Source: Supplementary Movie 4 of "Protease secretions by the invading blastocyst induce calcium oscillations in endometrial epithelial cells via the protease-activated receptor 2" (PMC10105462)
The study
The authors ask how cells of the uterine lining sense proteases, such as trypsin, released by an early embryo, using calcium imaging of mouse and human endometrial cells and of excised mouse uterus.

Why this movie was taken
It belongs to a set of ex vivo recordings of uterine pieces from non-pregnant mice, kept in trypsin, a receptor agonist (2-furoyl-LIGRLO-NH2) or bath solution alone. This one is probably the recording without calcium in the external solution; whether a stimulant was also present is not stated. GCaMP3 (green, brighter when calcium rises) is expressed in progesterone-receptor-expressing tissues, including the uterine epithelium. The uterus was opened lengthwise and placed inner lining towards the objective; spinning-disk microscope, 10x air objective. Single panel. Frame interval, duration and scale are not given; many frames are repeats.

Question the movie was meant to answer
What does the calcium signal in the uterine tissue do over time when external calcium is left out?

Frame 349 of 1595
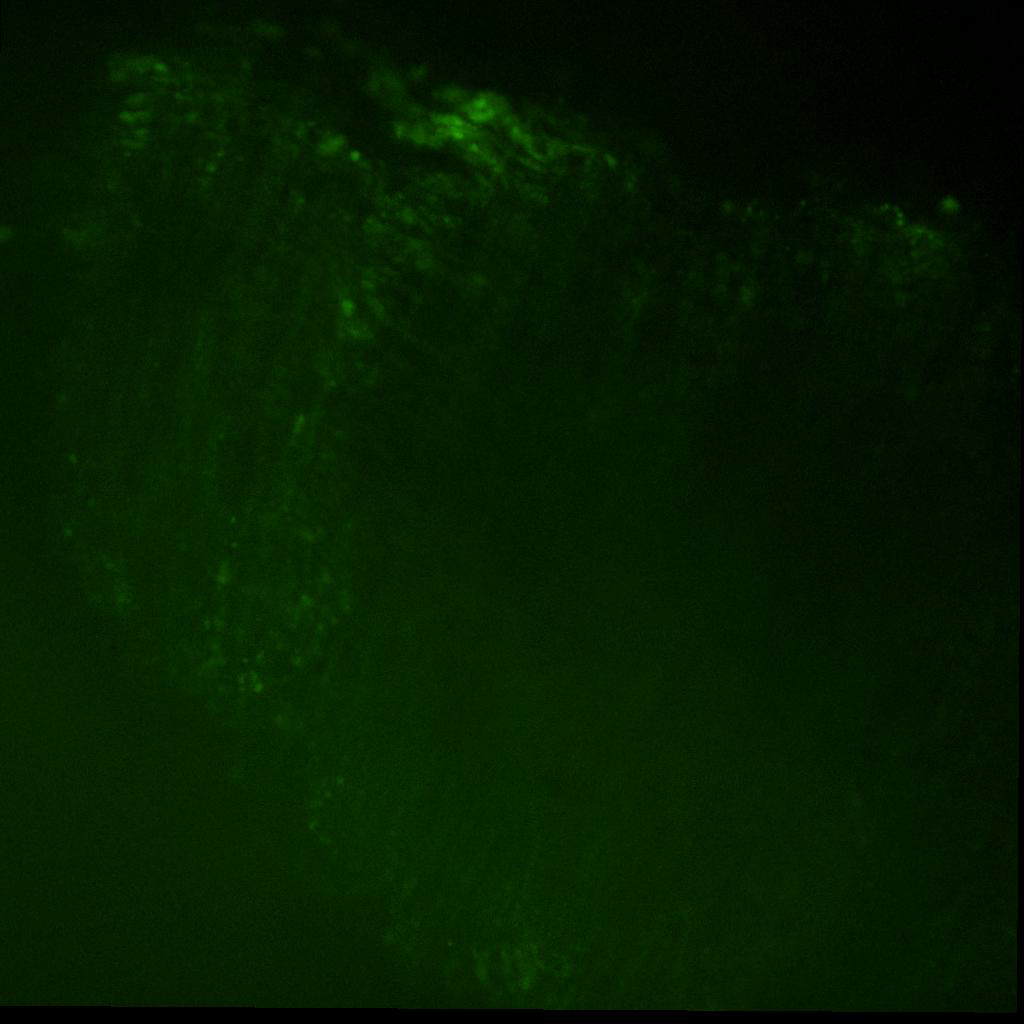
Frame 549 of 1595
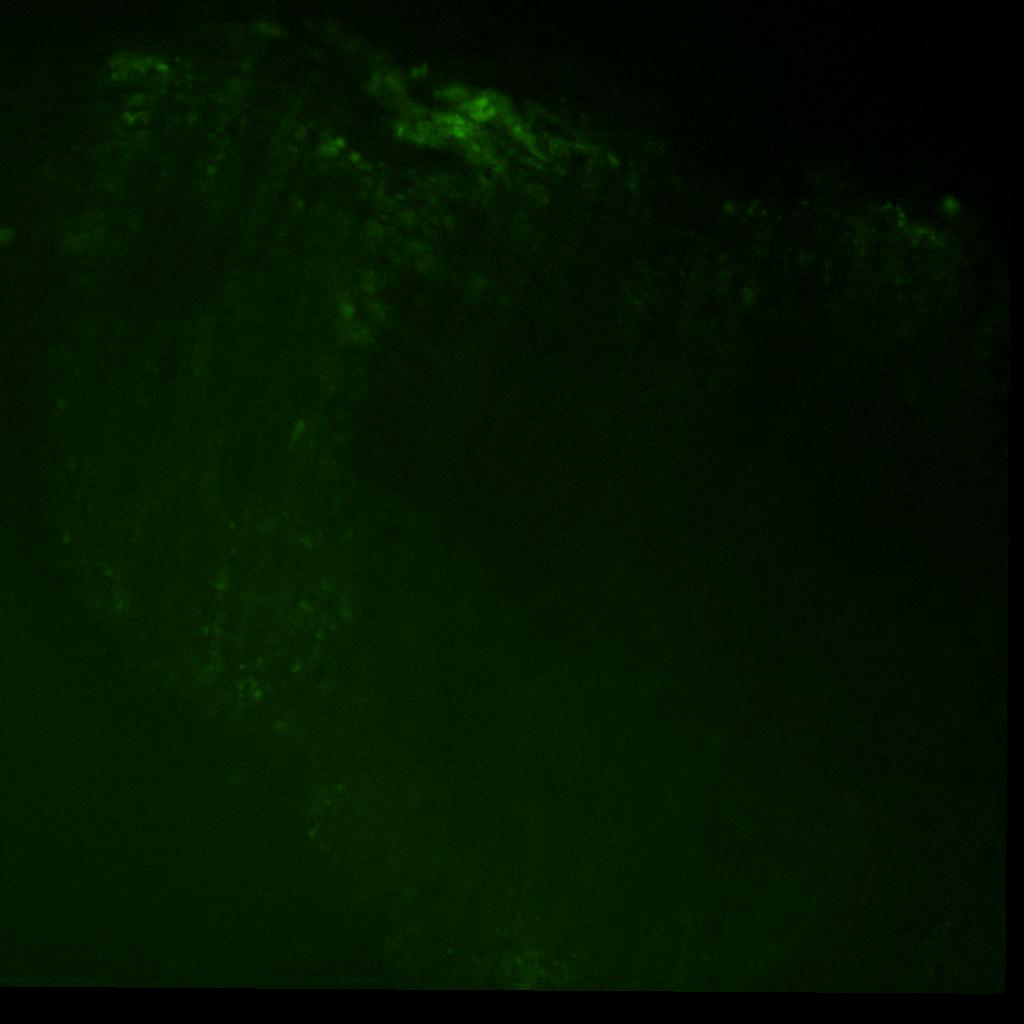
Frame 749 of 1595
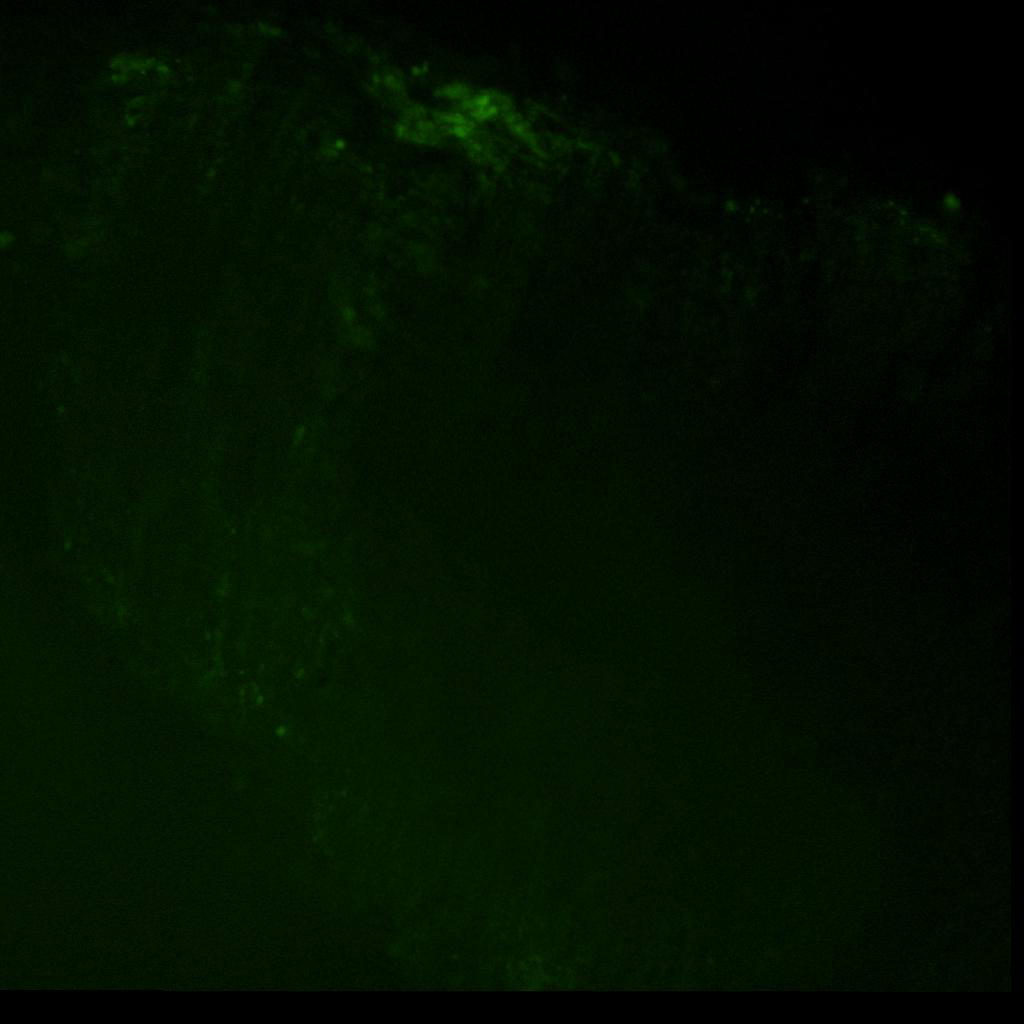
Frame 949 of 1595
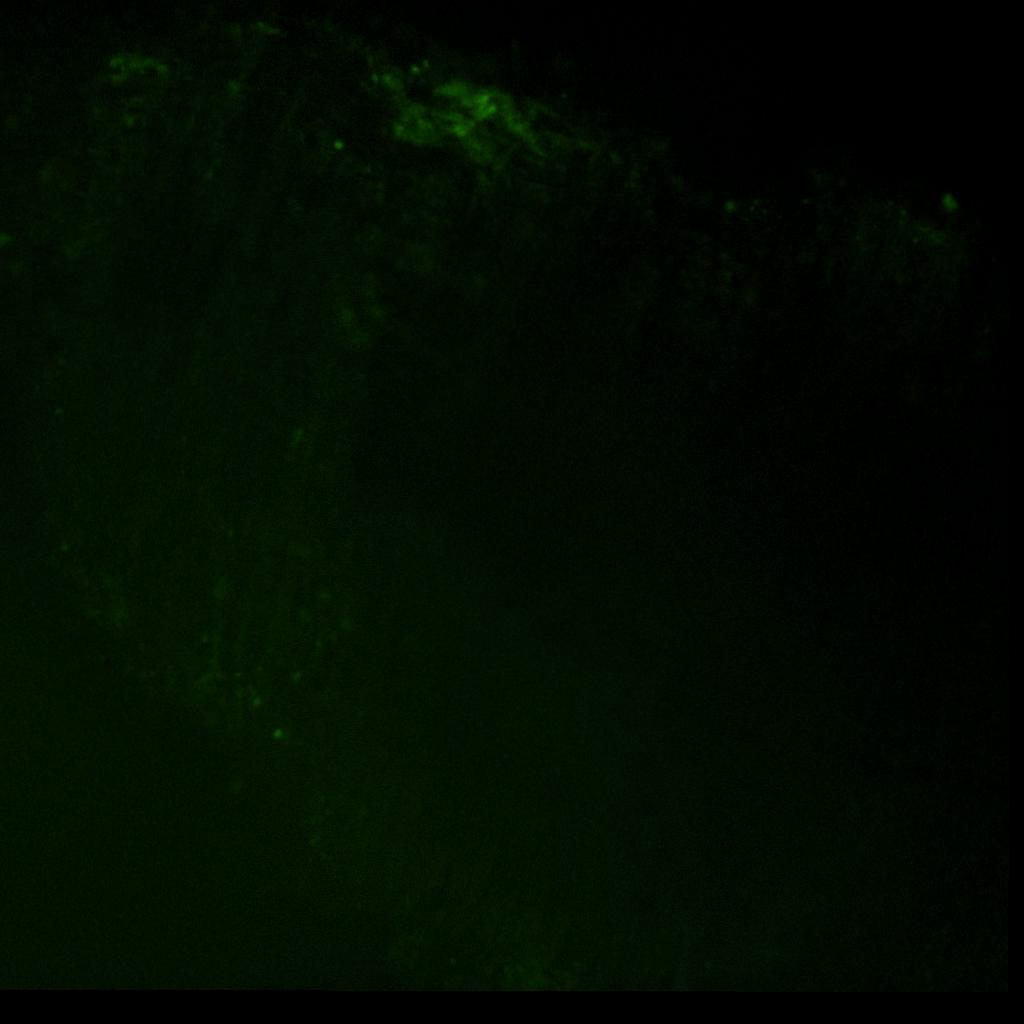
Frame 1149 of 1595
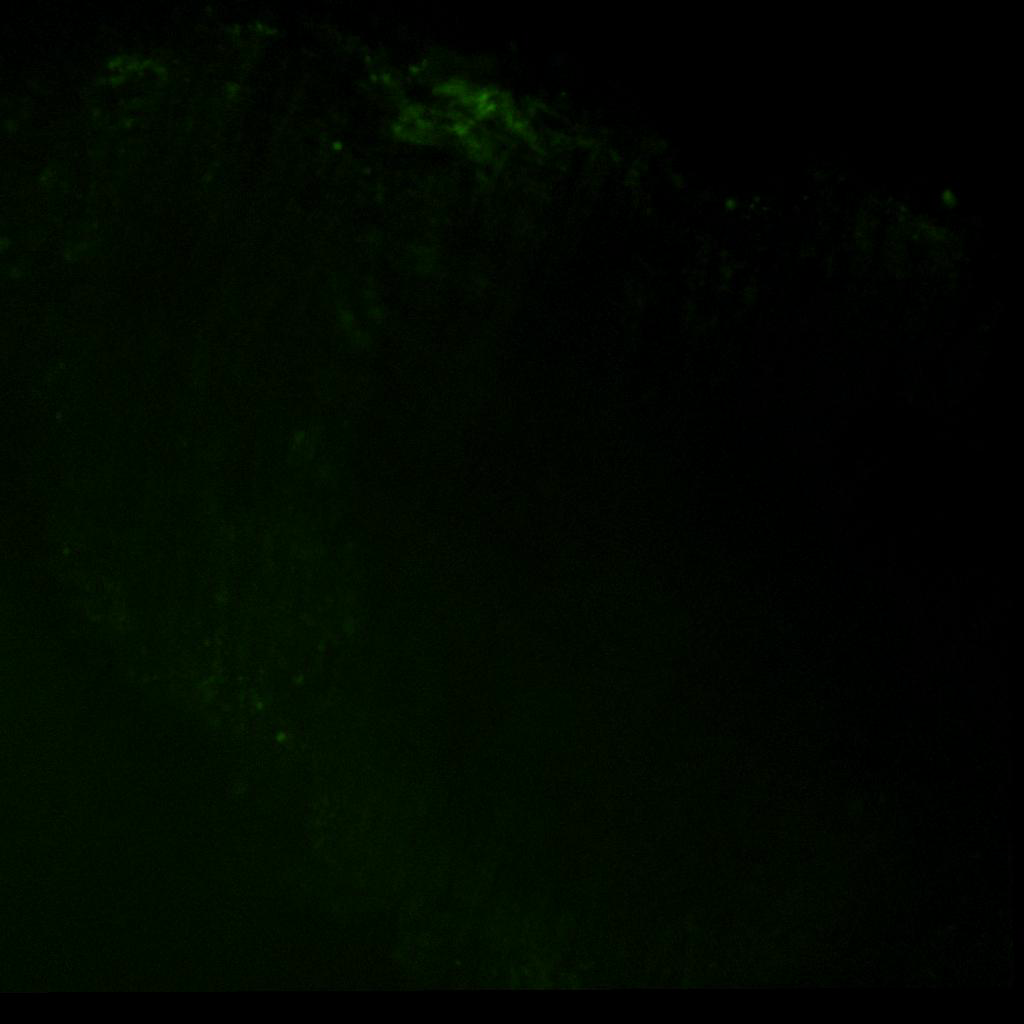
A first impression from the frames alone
One cell fires at least eight times, with events becoming rarer and weaker. Seen (notes): flashes near frames 253, 337, 430, 490, 592, 847, 1030 and 1285. Intervals are about 60-100 frames up to frame 592 and about 180-255 afterwards. Bleaching can shrink flashes and hide weak ones, but does not itself slow a pacemaker. In other work, human uterine epithelial cells without external calcium gave one transient and no oscillations (PMC8381647), so repeated firing is notable if calcium was truly absent. Inference: stores refill ever more slowly, or residual calcium sustains the rhythm.

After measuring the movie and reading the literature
One uterine lining cell's calcium pulses slow down
In a piece of mouse uterus probably filmed without outside calcium, one cell really does give eight calcium pulses that come further apart with time; whether they also weaken depends on how dye fading is corrected, and a fading of such pulses without calcium is already known.

Three tests that the mechanism needs cannot be run here: bath calcium is not measured, there is no calcium add-back, and no second calcium-free movie exists. The cause is therefore inferred. A like-for-like comparison with the other movies also failed, because the common detector missed this cell's train.

What is seen is solid. Eight of eight listed pulses come from one compact spot on the ridge, within a few pixels and with under one pixel of shift across each event. Gaps are 84, 93, 60 and 102 frames, then 255, 183 and 252 (P=0.024, one cell picked because it looked so). A matched filter finds no hidden pulse up to frame 1285; afterwards the film is too dark.

Weakening is unresolved. Relative to local brightness the pulses do not shrink, 0.15 to 0.35, but haze and clipping distort that measure. Relative to the contrast of nearby structures, the last two are smaller with all three references while the first six hold steady.

Among five sites with enough events in this movie, three slow, all on one ridge. A fourth keeps nearly equal gaps (if one tiny peak is dropped) and gets weaker, and a fifth is irregular. So 'spacing, not size' is not a rule. In the other three movies 17 of 56 sites slow and 16 of 56 speed up: slowing of a single site is common, though there is no net trend.

Run-down through limited store refilling is the best reading, at about even odds. Mouse endometrial oscillations need stores and Orai1. Cultured cells without calcium show one to three peaks, then silence (Figs 1D and 3F). That eight pulses appear here may reflect residual calcium, since the tissue method names no chelator while the cell method adds EDTA. Adaptation, tissue decline or chance irregularity is the main rival.

The claimed surprise is smaller than stated. The single-transient result in PMC8381647 came from Ishikawa cells, and that paper saw several declining oscillations when store entry was blocked. The source says its calcium-free tissue response was 'strongly reduced', without a trace. PMC12504177 already reports, with GCaMP3 in opened mouse uterus, oscillations that disappear over time in calcium-free saline. What remains new is one cell's pulse-by-pulse timing: real, but an example of known run-down rather than a finding.

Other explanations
1. Slowing not caused by calcium removal (adaptation, fading handling stimulus, phototoxicity, tissue decline, or chance irregularity). For: 17 of 56 sites in the other movies slow, and a cell in file 2 has gaps that lengthen from about 16-24 to 47-65 frames when checks picks are pooled, although its ratio is 1.6 in a check and 1.02 in a check, so it is fragile. Against: no net slowing in those movies. Probability 0.4.
2. Residual calcium in the folds sustains firing. The ex vivo method names no chelator; the cell method adds 5 mM EDTA. Untestable here, compatible with the main reading.
3. Missed late events or different cells. Against: matched filter, centroids. <0.05 to frame 1285.
4. Motion, focus or bleaching makes the events. Against: checks. <0.03. Bleaching does account for much of the raw height loss; not shown to account for all of it.
5. Local coupling: neighbours fire near this cell at frames 337-349, 430-439 and 484-499, but coincidence does not beat a shift null (P 0.10-0.52 early). Undecided; it also means the three slowing sites may not be independent.

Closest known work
Nearest: PMC12504177 (opened at passages; figures not seen). Opened mouse uterus, GCaMP3 in Trpv6-expressing epithelial cells: regular oscillations 'disappeared over time in the absence of extracellular Ca2+' (0.5 mM EGTA) and after store depletion; lower calcium gave fewer signals. Same tissue, sensor and run-down; differs in driver line, chelator and spontaneous start. Left as new: only the pulse-by-pulse spacing of single cells, with this cell giving eight pulses.
PMC10105462 (source, opened): run-down in cultured cells, reduction in tissue.
PMC8381647 (opened): one transient without external calcium, in Ishikawa cells, not primary human epithelium as the first reader implied; a store-entry blocker stopped oscillations immediately or 'after several declining oscillations', so several fading pulses are on record.
PMC4653679 (not opened; abstract): mesothelial oscillations can continue without plasma-membrane calcium exchange.

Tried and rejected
Repeat and splice check: no repeats among sampled frames. Ten further traces: no second eight-event train. Neighbour synchrony: not above a shift null. First population detector gave no output; the next was dominated by drift and early bleaching (125 of 193 events in the first tenth); a stricter one recovered seven of eight events of this cell. Common interval test across movies: missed this cell's train, so usable only for the other movies. My first draft said weakening was mostly bleaching; the independent brightness references contradict that for the last two events, so it is withdrawn. Falling population rate (15, 19, 5, 3, 1, 1 per sixth; file 4: 150, 148, 86, 84, 68, 61) is not used as proof because late detection is poorer.

